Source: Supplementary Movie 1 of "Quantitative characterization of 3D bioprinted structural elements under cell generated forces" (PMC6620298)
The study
The authors mix living cells with collagen-1 solution, 3D print the mixture as thin beams into a soft culture medium made of packed (jammed) microgels swollen in liquid growth medium, and study the mechanics of the printed beams while varying the beams and the surrounding medium.

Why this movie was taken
It is a close-up at the scale of single cells, to look at how cells and the collagen around them behave after printing. The cells are NIH-3T3 mouse fibroblasts dyed with cell tracker green (CMFDA; green). The red fibres are presumably the collagen-1 network; the text does not state the colour or how it was imaged. Collagen is 1 mg/mL and the microgel shear modulus G' is 1.92 Pa (title card). Confocal microscopy, single panel. An opening title card precedes the images. The printed clock is in hours and starts at 0.0 hr; the interval and total duration are not stated, and the last frame also reads 0.0 hr, so the sequence may repeat. Scale bar 20 µm.

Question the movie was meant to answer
What do the cell and the surrounding fibre network do over time, and is there any relation between them?

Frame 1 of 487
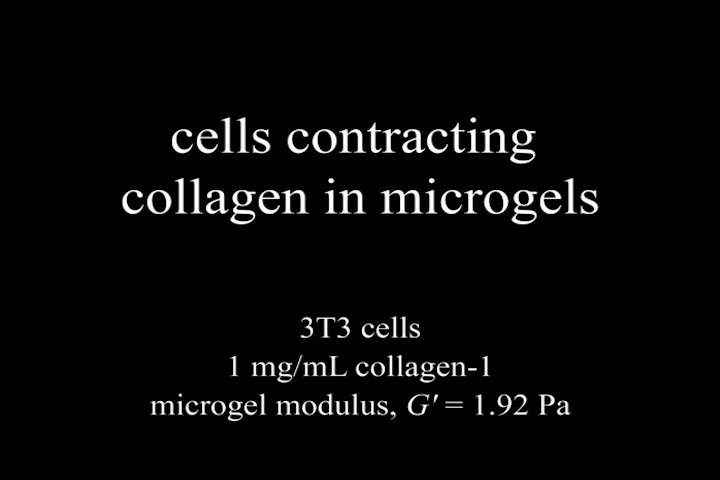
NIH-3T3 fibroblasts are connective-tissue cells that pull on the matrix around them. In other collagen gels, they grip fibrils through integrins, chiefly the collagen-binding β1 family, and link them at adhesions to actin. Myosin II then shortens the actin network, so that protrusions extend, attach and retract, drawing fibres inward. Collagen-1 at 1 mg/mL forms a sparse, compliant network whose fibres buckle under compression and stiffen and align under tension, which lets one cell's pull reach several cell lengths away. Around the printed beam, the packed microgels supply medium and act as a weak solid: a G' of 1.92 Pa is very soft, so they should offer little resistance to contraction, though they yield and flow if stressed enough.

The experiment asks whether the CMFDA-loaded cell and the fibres, presumably the collagen, move together. Cell-generated traction predicts fibres moving toward the cell in step with its protrusion and retraction; drift or passive gel settling would instead shift fibres regardless of what the cell does.

The opening card shows no cell or matrix yet, so their starting state is unknown. Its wording, "cells contracting collagen", is the authors' interpretation, which the coming frames must support.

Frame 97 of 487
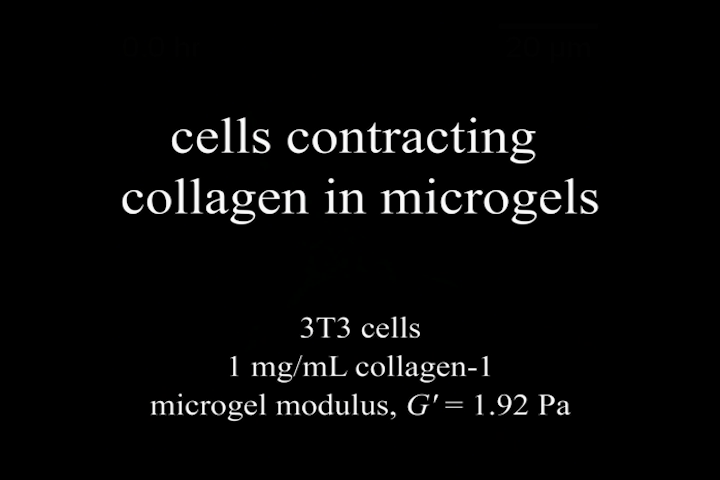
The cell and its collagen have not yet been followed through any time: the title card is only starting to dissolve into the first image, and the clock showing through it reads 0.0 hr. A barely visible trace near the middle of the field, with thin extensions, is probably the CMFDA-loaded fibroblast. If so, it may already be spread and branched at time zero, which would mean the clock starts after the cell had time to adhere and extend protrusions, since freshly suspended fibroblasts are usually round. The trace is too faint to confirm this, or to separate cell from fibres.

Any brightening over the next frames will come from the fade, not from dye uptake or collagen gathering. The first fully visible image should serve as the baseline, and the collagen may already carry tension by then.

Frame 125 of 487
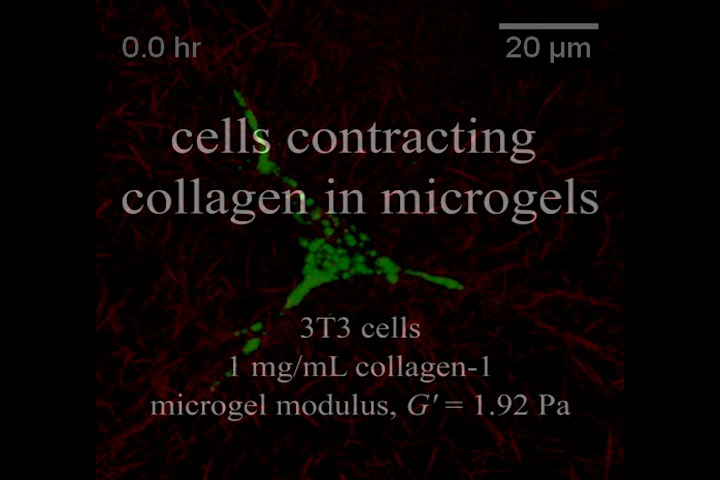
The fibroblast is already spread and branched at 0.0 hr, which confirms the earlier guess: it has had time to adhere and extend before the clock starts. Three thin arms reach roughly 15–35 µm from a compact body into the collagen, a shape typical of fibroblasts in soft three-dimensional gels, where actin and microtubules support slender extensions between anchorage points. The CMFDA signal breaks into beads along the arms and rounded lumps a few micrometres or less across in the body. These could be membrane blebs, driven by myosin-powered cortical pressure, or dye-filled compartments; arms leaving the confocal plane could also explain some gaps. Cell fragmentation cannot yet be excluded.

The presumed collagen is a mesh of short, variously oriented fibres, with longer strands beyond the short, continuous arm and a bundle of near-parallel strands running along and past the beaded arm. The cell may hold these under tension, but a static image cannot show pulling. Nothing has moved; only the fade has progressed.

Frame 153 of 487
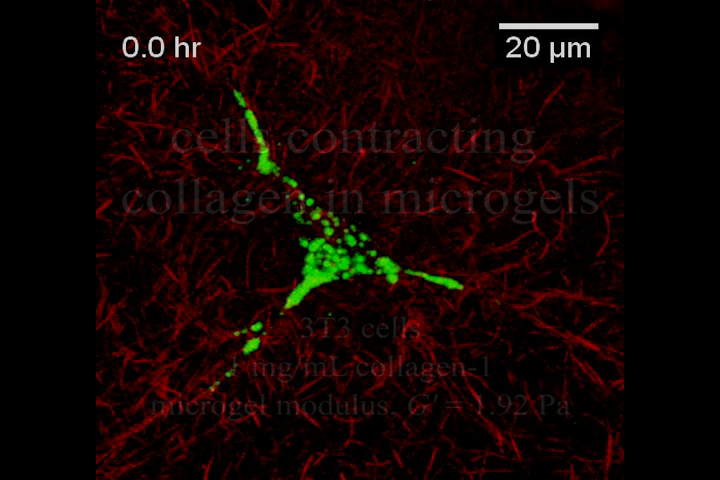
The fibroblast and its collagen have not changed: the clock still reads 0.0 hr, every arm, bead and fibre keeps its place, and the stronger CMFDA signal comes only from the fade. This is still one time point, so it says nothing yet about blebbing, fragmentation or pulling.

The clearer image does improve the baseline. Much of the collagen is short and variously oriented, but longer strands continue outward from the tip of the short, continuous arm, and a bundle runs in line with the beaded arm and on past its end. This arrangement fits traction already applied at the arm tips, because fibrils under tension turn toward the pulling direction. Flow during printing, uneven gelation or another cell beyond the field could also have aligned them. If traction is responsible, these strands should shift toward the cell, or recoil when an arm lets go.

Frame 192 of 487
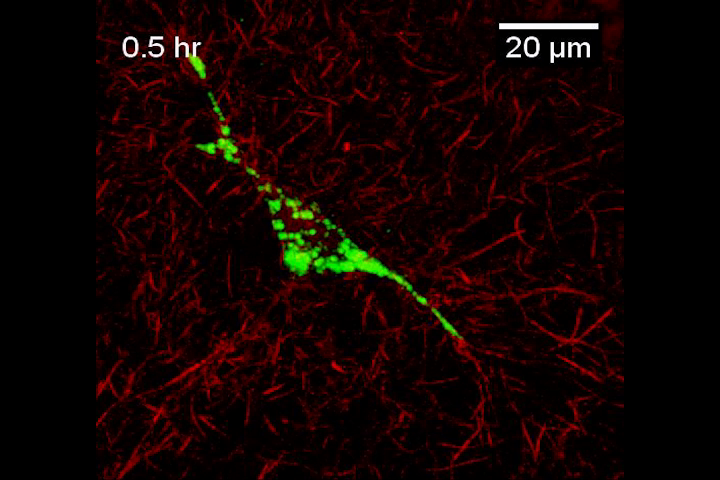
The fibroblast is repolarizing from three arms toward a two-ended shape. The beaded arm is reduced to a stub by 0.2–0.3 hr and gone by 0.5 hr, probably because its adhesions released and actomyosin pulled it in. Meanwhile, the long arm reaches roughly 10 µm farther, and the short arm, whose visible continuous part first draws back, swings and re-extends to end on a curved collagen strand. This coordinated remodelling argues against cell fragmentation. The CMFDA-poor area inside the body may be the nucleus.

The collagen is not yet being gathered: up to 0.3 hr the mesh shifts mostly as a unit, and by 0.5 hr the shared drift is about 3 µm. Between 0.3 and 0.5 hr, however, as the last trace of the beaded arm disappears, the aligned tract it lay along slips roughly 3–4 µm away from the cell beyond that drift, and the gel in this plane spreads by about 2%. Elastic recoil after a load is released would do this, although a pull from beyond the field along the same tract could too. The strands stay aligned, so their alignment outlasts that arm's pull or predates it.

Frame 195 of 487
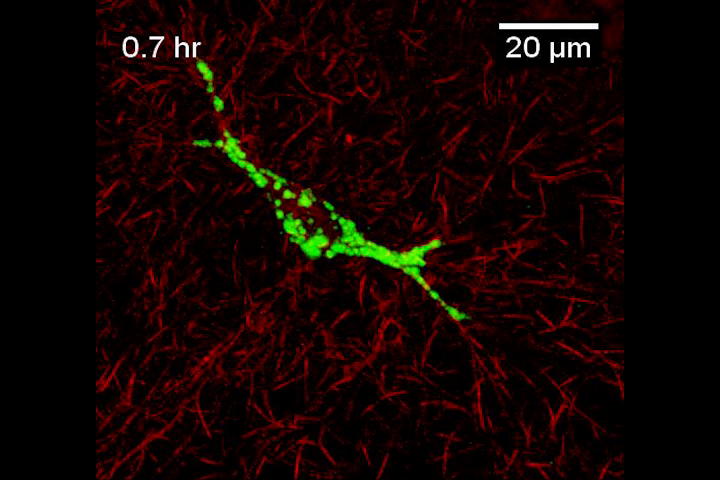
The fibroblast now visibly reels in collagen while it branches the arm that ends in the fibre-rich region. Between 0.5 and 0.7 hr the fibres draw together, so that the gel in this plane loses about 6% of its area. Beyond the branching arm they move roughly 3 µm cellward relative to the overall drift, and those below the body about 2 µm. The arm's tip rides inward with its neighbouring fibres by about 4 µm, as expected if adhesions hold while actomyosin shortens the arm. Individual fibres, including a star-shaped junction, can be followed through the step, so a focal shift alone explains it poorly; cells outside the field could add to the pull.

The base of this arm thickens and a blunt new branch roughly 8 µm long sprouts from it, probably by actin polymerization as actomyosin squeezes cytoplasm in. The branch points along a strand that lay there at 0.5 hr, consistent with contact guidance. The body's bulging corner draws in, making the cell more spindle-shaped, while the opposite arm persists and fills in near the body.

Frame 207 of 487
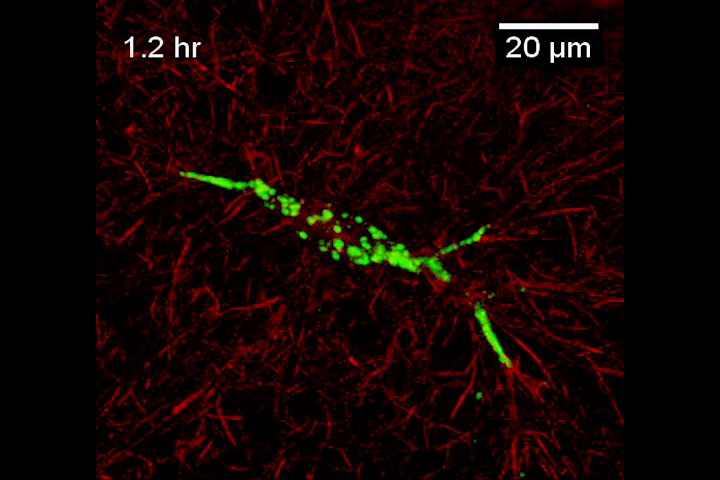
The fibroblast strengthens its polarity toward the fibre-rich side and keeps drawing collagen in. There, the branch first elongates while the lower extension thins into beads; by 1.0 hr that extension thickens with a blunt tip, then advances quickly. By 1.2 hr the upper tip lies roughly 10 µm and the lower about 12 µm farther out beyond shared drift, while the fibres ahead of them move the other way, nearly 3 µm cellward in the first step alone. Over the interval the gel in this plane loses another 6% or so of its area. Arms advancing over collagen that is moving inward is what grip, pull and renewed protrusion would produce, and the clearer fans beyond both tips fit it, though focus also changes which strands are visible.

At the opposite end, the long beaded arm shortens by 1.0 hr and is gone by 1.2 hr as its small side branch becomes the main arm, probably through adhesion release and actomyosin recoil. The presumed nuclear region shifts about 5 µm, only partly beyond the gel's own drift, so pulling of the nucleus is uncertain. The lumps, scattered around it, now favour dye-filled compartments over surface blebs.

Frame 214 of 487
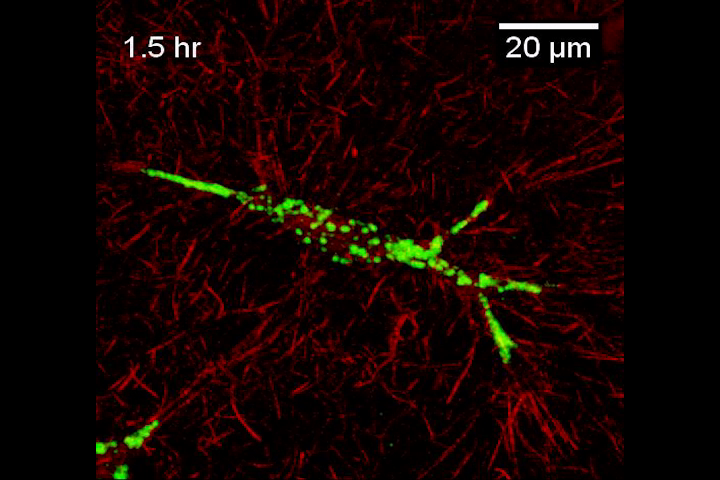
The fibroblast stretches from both ends while it hauls collagen past its arms. Between 1.2 and 1.4 hr fibres beyond the lower arm move about 3 µm cellward relative to drift although the arm's tip hardly moves, as if the cell were passing fibres inward rather than merely shortening; the gel in this plane loses about 3% of its area in each step. That tip widens, then frays and draws back about 1–2 µm, probably as adhesion and contraction compete there. The opposite arm lengthens about 8 µm in two steps while the presumed nuclear region barely advances. A third, middle arm becomes continuous by 1.4 hr; specks along its path at 1.2 hr suggest part of it already existed out of focus, and beads now join the lower arm to the body. The upper branch sweeps about 5 µm toward aligned collagen.

Fibres still fan out from where the withdrawn beaded arm left the opposite end, so the matrix keeps, for now, the pattern of an arm that is gone.

A second CMFDA-loaded cell enters the field or focal plane by 1.4 hr. Straight strands run from its tip toward the first fibroblast, so it may share in the pull; fibroblasts elsewhere build such tracts between them.

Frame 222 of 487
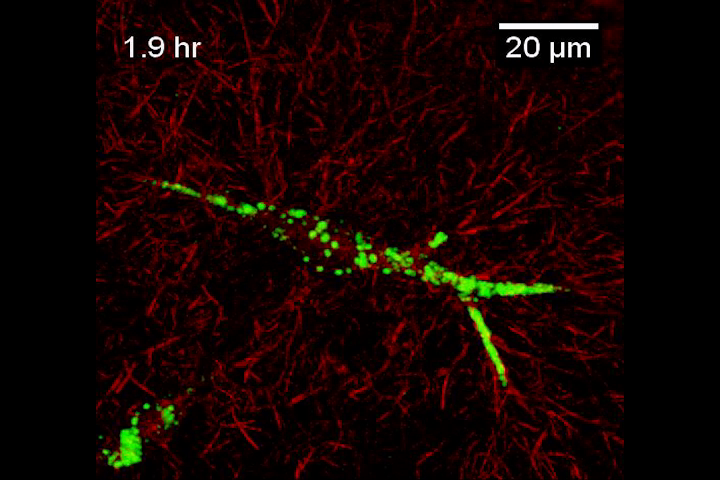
The fibroblast reshapes its arms while the collagen around it almost stops contracting. From 1.5 to 1.9 hr the gel in this plane changes area by less than 1% in total, though fibres near the lower tip still creep about 1–1.5 µm cellward per step. Traction is therefore probably intermittent and concentrated at that arm, which advances about 5 µm and changes from frayed to tapered, as an anchored, tensed tip would. The opposite arm lengthens another 3–4 µm by 1.7 hr, then thins and its visible end draws back about 5–7 µm by 1.9 hr, with specks persisting beyond it, so part of this may be emptying or focus. The middle arm breaks up at 1.7 hr, though its tip beads lie farther out, then becomes thick and continuous by 1.9 hr; cytoplasm may have flowed in, or the arm returned to focus. The upper branch's visible end shifts roughly 10 µm bodyward, probably by retraction.

At 1.7 hr a collagen fan meets the lower tip, its apex several micrometres nearer the cell. Neighbouring fibres move far less than that, so the advancing tip and newly visible strands explain most of the change, rather than one tightly hauled bundle. The fan and the tract toward the second cell fade by 1.9 hr as the visible fibre pattern changes.

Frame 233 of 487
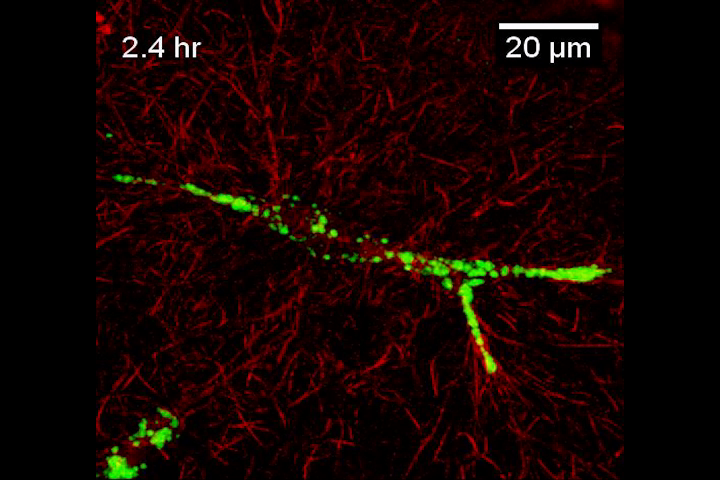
The fibroblast again stretches from both ends, and contraction of its collagen resumes. The gel in this plane is nearly still until 2.0 hr, then loses about 3% and 2% of its area in the next two steps. Beside the lower arm fibres move up to about 3 µm cellward relative to drift between 2.2 and 2.4 hr, and the arm's tip moves with them, as it would if its adhesions held while actomyosin shortened the arm. A crossed fibre near the second cell hardly moves, so this is traction directed at the branched end and not uniform drift. The collagen fan, clear again by 2.0 hr, follows the tip, and fibres flank the shaft too.

The opposite arm reaches about 8 µm farther by 2.0 hr and then holds, while the middle arm advances about 5 µm, then more slowly, for roughly 9 µm in total. Its CMFDA-filled cytoplasm concentrates at the tip as its base thins, then beads refill the base by 2.4 hr. The upper branch is gone by 2.0 hr, probably withdrawn or out of focus. The lower tip draws back, re-extends and draws back again, a net 3 µm or so. The body looks slimmer by 2.4 hr, consistent with pulling between anchored ends.

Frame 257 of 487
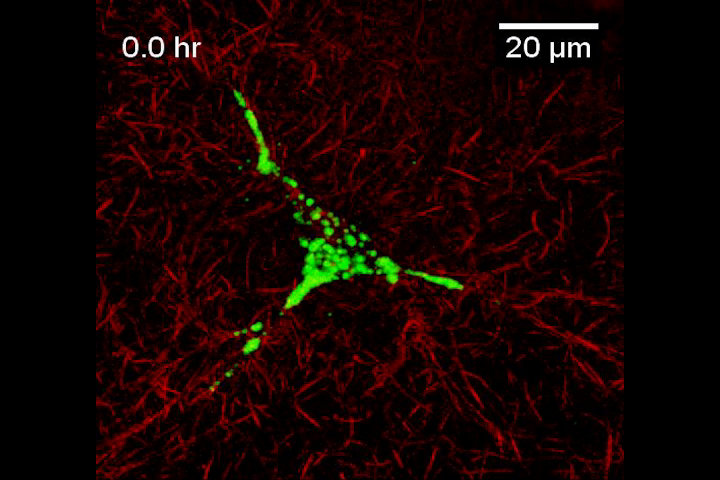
The fibroblast shortens its branched end and keeps gathering collagen as the record stops. Between 2.4 and 2.6 hr the lower arm's tip draws back about 7 µm and the middle arm about 3 µm, its tapered tip turning blunt, while the opposite arm holds and becomes continuous. A reference spot across the body moves less than 1 µm, so this is not bulk drift. Fibres beyond the branched end move nearly 2 µm cellward and the gel in this plane loses another 2–3% of its area, but the lower tip retreats much farther than its fibres, so actomyosin contraction with partial adhesion release is likely. Strands still flank that arm and continue past its tip. The diffuse collagen-channel haze inside the body is probably scatter from the cell, not gathered collagen. The second cell's visible lumps lie 8–9 µm nearer, consistent with migration or a focal change.

The return to three arms at 0.0 hr is a replay. Over 2.6 hr the cell went from nearly 70 to about 100 µm end to end, while the gel in this plane lost about a fifth of its area. It shortened by about a quarter along a diagonal near the cell's long axis and hardly across it, as a cell pulling from its two ends would do. The spot beside the body moved only about 2 µm because inward motion is greatest beyond the arms.

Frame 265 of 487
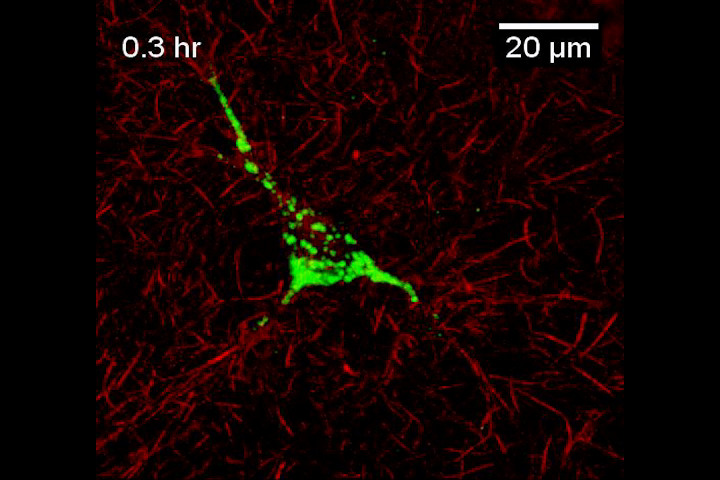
The replay shows that the fibroblast's repolarization begins with retraction on two sides, without gathering of collagen. The beaded arm's visible end draws in about 15 µm by 0.2 hr and about 6–8 µm more by 0.3 hr, leaving a short stub and a bead remnant. The short arm swings, and its continuous part shortens by about 9 µm, with specks beyond its tip that may be a thin extension out of focus. The long arm first dips about 2–3 µm, then reaches about 7 µm farther as a thin taper. CMFDA-filled cytoplasm meanwhile gathers along the body edge between the two shortened arms, probably returned by actomyosin contraction.

The aligned strands around the beaded arm do not follow it toward the body: they shift with or slightly away from the cell, and the gel in this plane keeps its area within about half a per cent. The arm therefore probably let go and slid back along its fibres rather than hauling them in, even though at 0.3 hr the tract still converges on the bead remnant. Landmarks on both sides of the body shift together by only 1.5–2 µm, so drift explains neither arm's shortening.

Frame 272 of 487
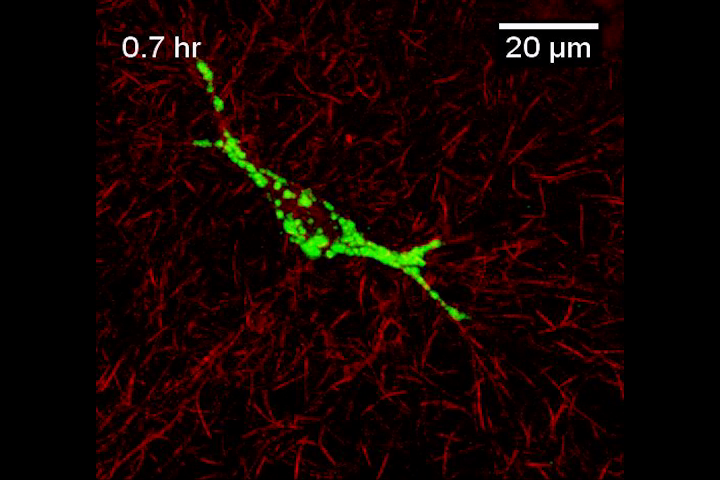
The fibroblast lets go on one side and then pulls on the other. From 0.3 to 0.5 hr, as the beaded arm's stub and remnant vanish, the collagen knot and tract there slip roughly 3–4 µm away from the cell beyond drift, mostly without changing their pattern. That fits elastic recoil, or a pull from beyond the field, better than a focal change. By 0.7 hr the tract has moved back about 1 µm as the whole plane starts to contract, losing about 6% of its area.

The cell rebuilds both ends in turn. By 0.5 hr the former short arm reaches about 12 µm farther, passing through where specks lay at 0.3 hr, so part of its thin tip was probably already there. By 0.7 hr its tip shifts about 4 µm toward the cell's other side together with the collagen around it, while its base thickens and the blunt branch appears, probably as actomyosin pushes cytoplasm in and actin polymerization opens a second front. An anchored arm that shortens and fills would move its fibres in just this way.

The opposite arm gains its side branch by 0.5 hr, then its near part fills with CMFDA-loaded cytoplasm. The body's rounded corner, left behind by the beaded arm, then draws in.

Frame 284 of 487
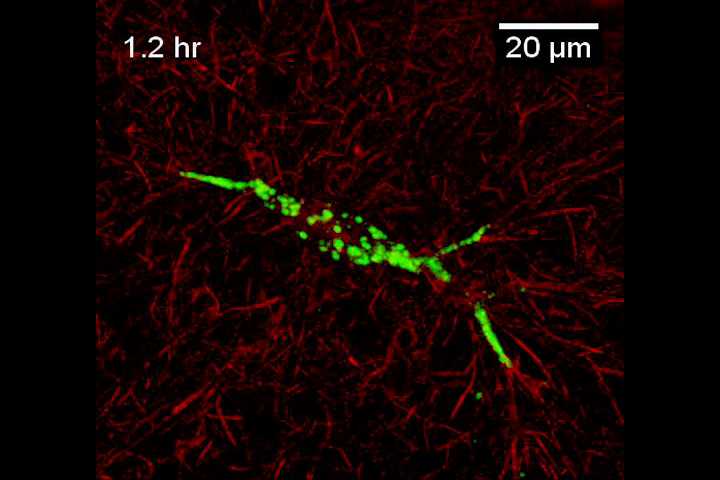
The fibroblast probes with thin arms first, then fills some with cytoplasm, and pulls collagen inward throughout. By 0.9 hr the upper branch and the side branch at the opposite end each reach about 6 µm farther, as the body's bulging corner flattens. The lower extension hardly gains and thins, then thickens behind a blunt tip at 1.0 hr. Collagen already radiates from both leading tips at 0.9 hr, before that filling, and fibres beyond them have moved nearly 3 µm cellward since 0.7 hr. Thin arms may therefore already grip and pull before actomyosin drives CMFDA-loaded cytoplasm into them.

At the opposite end, the side branch's visible tip draws back or leaves focus by 1.0 hr as the beaded arm shortens. By 1.2 hr the beaded arm is gone and the side branch is thick and continuous, probably having gained its cytoplasm.

The lower tip jumps about 9 µm in the last step. The field drifts about 2 µm in that step and many fibres change with focus, but gel near the tip moves inward relative to the drift, so most of the jump is real advance over the collagen. That step is the least reliable, yet contraction also appears in the two clearer steps before it, about 1.5% of area in each.

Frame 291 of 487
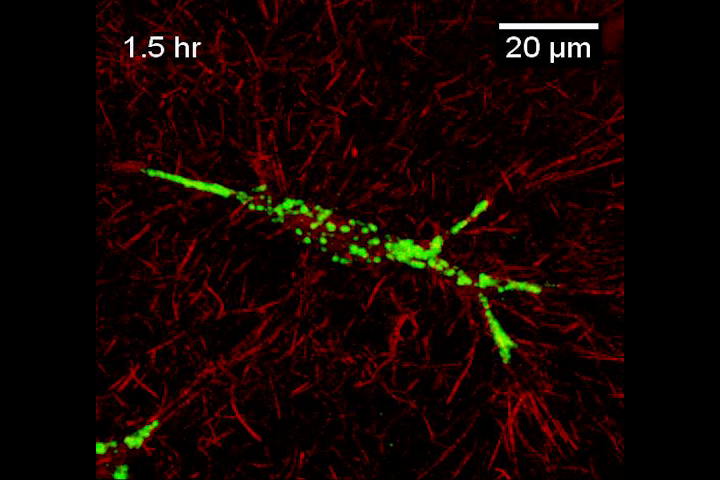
The fibroblast redistributes its cytoplasm within arms it already has as it stretches from both ends, and the collagen around it contracts in both steps. The gel in this plane loses about 3% of its area by 1.4 hr and again by 1.5 hr; in the second step the fibres are matched especially clearly, so focal change is a poor explanation. Fibres ahead of the lower arm come in fastest, about 3 µm in the first step and 1 µm in the second.

The opposite arm advances about 4 µm in each step and fills into a smooth rod, with a collagen strand continuing in line from its tip, consistent with protrusion along an anchored fibre; fibres ahead of it move slightly cellward, so that end pulls too. In the lower arm, CMFDA-filled cytoplasm gathers in a wide tip while the shaft thins by 1.4 hr; it then spreads back into a forked wedge. That fits actomyosin moving cytoplasm between neck and tip. The upper branch keeps a filled outer part as its base gains a gap, perhaps through the same transfer or a focal change.

The fan that met the lower tip at 1.2 hr has its visible apex roughly 8 µm beyond it by 1.5 hr. Because the surrounding fibres moved inward meanwhile, this is probably a change in which strands are visible or gripped, not release of the gel.

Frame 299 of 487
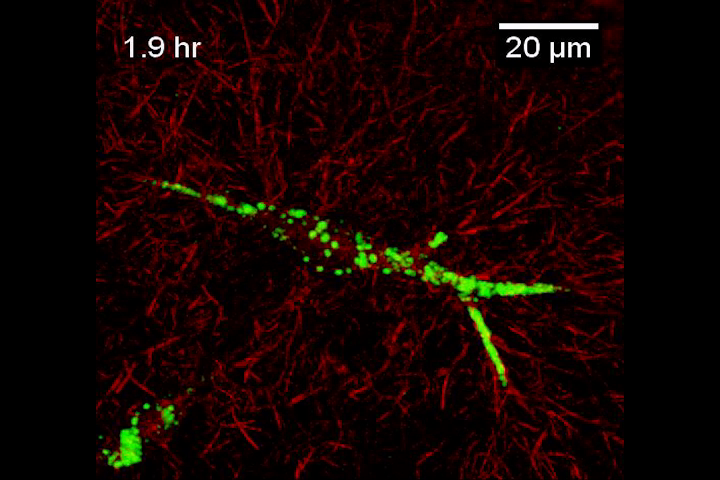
The fibroblast is shifting cytoplasm between arms whose tips largely stay extended, during a lull in collagen contraction. The middle arm has a roughly 8 µm dye-poor neck at 1.7 hr, yet its beaded tip already lies about 6 µm farther out; by 1.9 hr CMFDA-loaded cytoplasm fills it to nearly that point. Meanwhile the lower arm turns from wedge to narrow rod, advancing 2–3 µm per step, and the upper branch collapses to a rounded lump near the body, probably retracting. Specks persist past the thinned opposite arm, so its apparent retreat was probably partly emptying or focus.

The gel in this plane changes area by less than 1% over both steps, and the loop and a straight fibre beside the arm move under 1 µm by 1.7 hr. Fibres close to the lower tip still come in by 1–1.5 µm per step, so weak pulling probably continues there. The fan that meets this tip at 1.7 hr owes most of its 6 µm nearer apex to the tip's advance and to newly visible strands. Net contraction thus pauses while the cell rearranges its arms, perhaps because new adhesions are not yet loaded.

The second cell's tip advances about 7 µm along the strands between the cells by 1.7 hr, consistent with contact guidance.

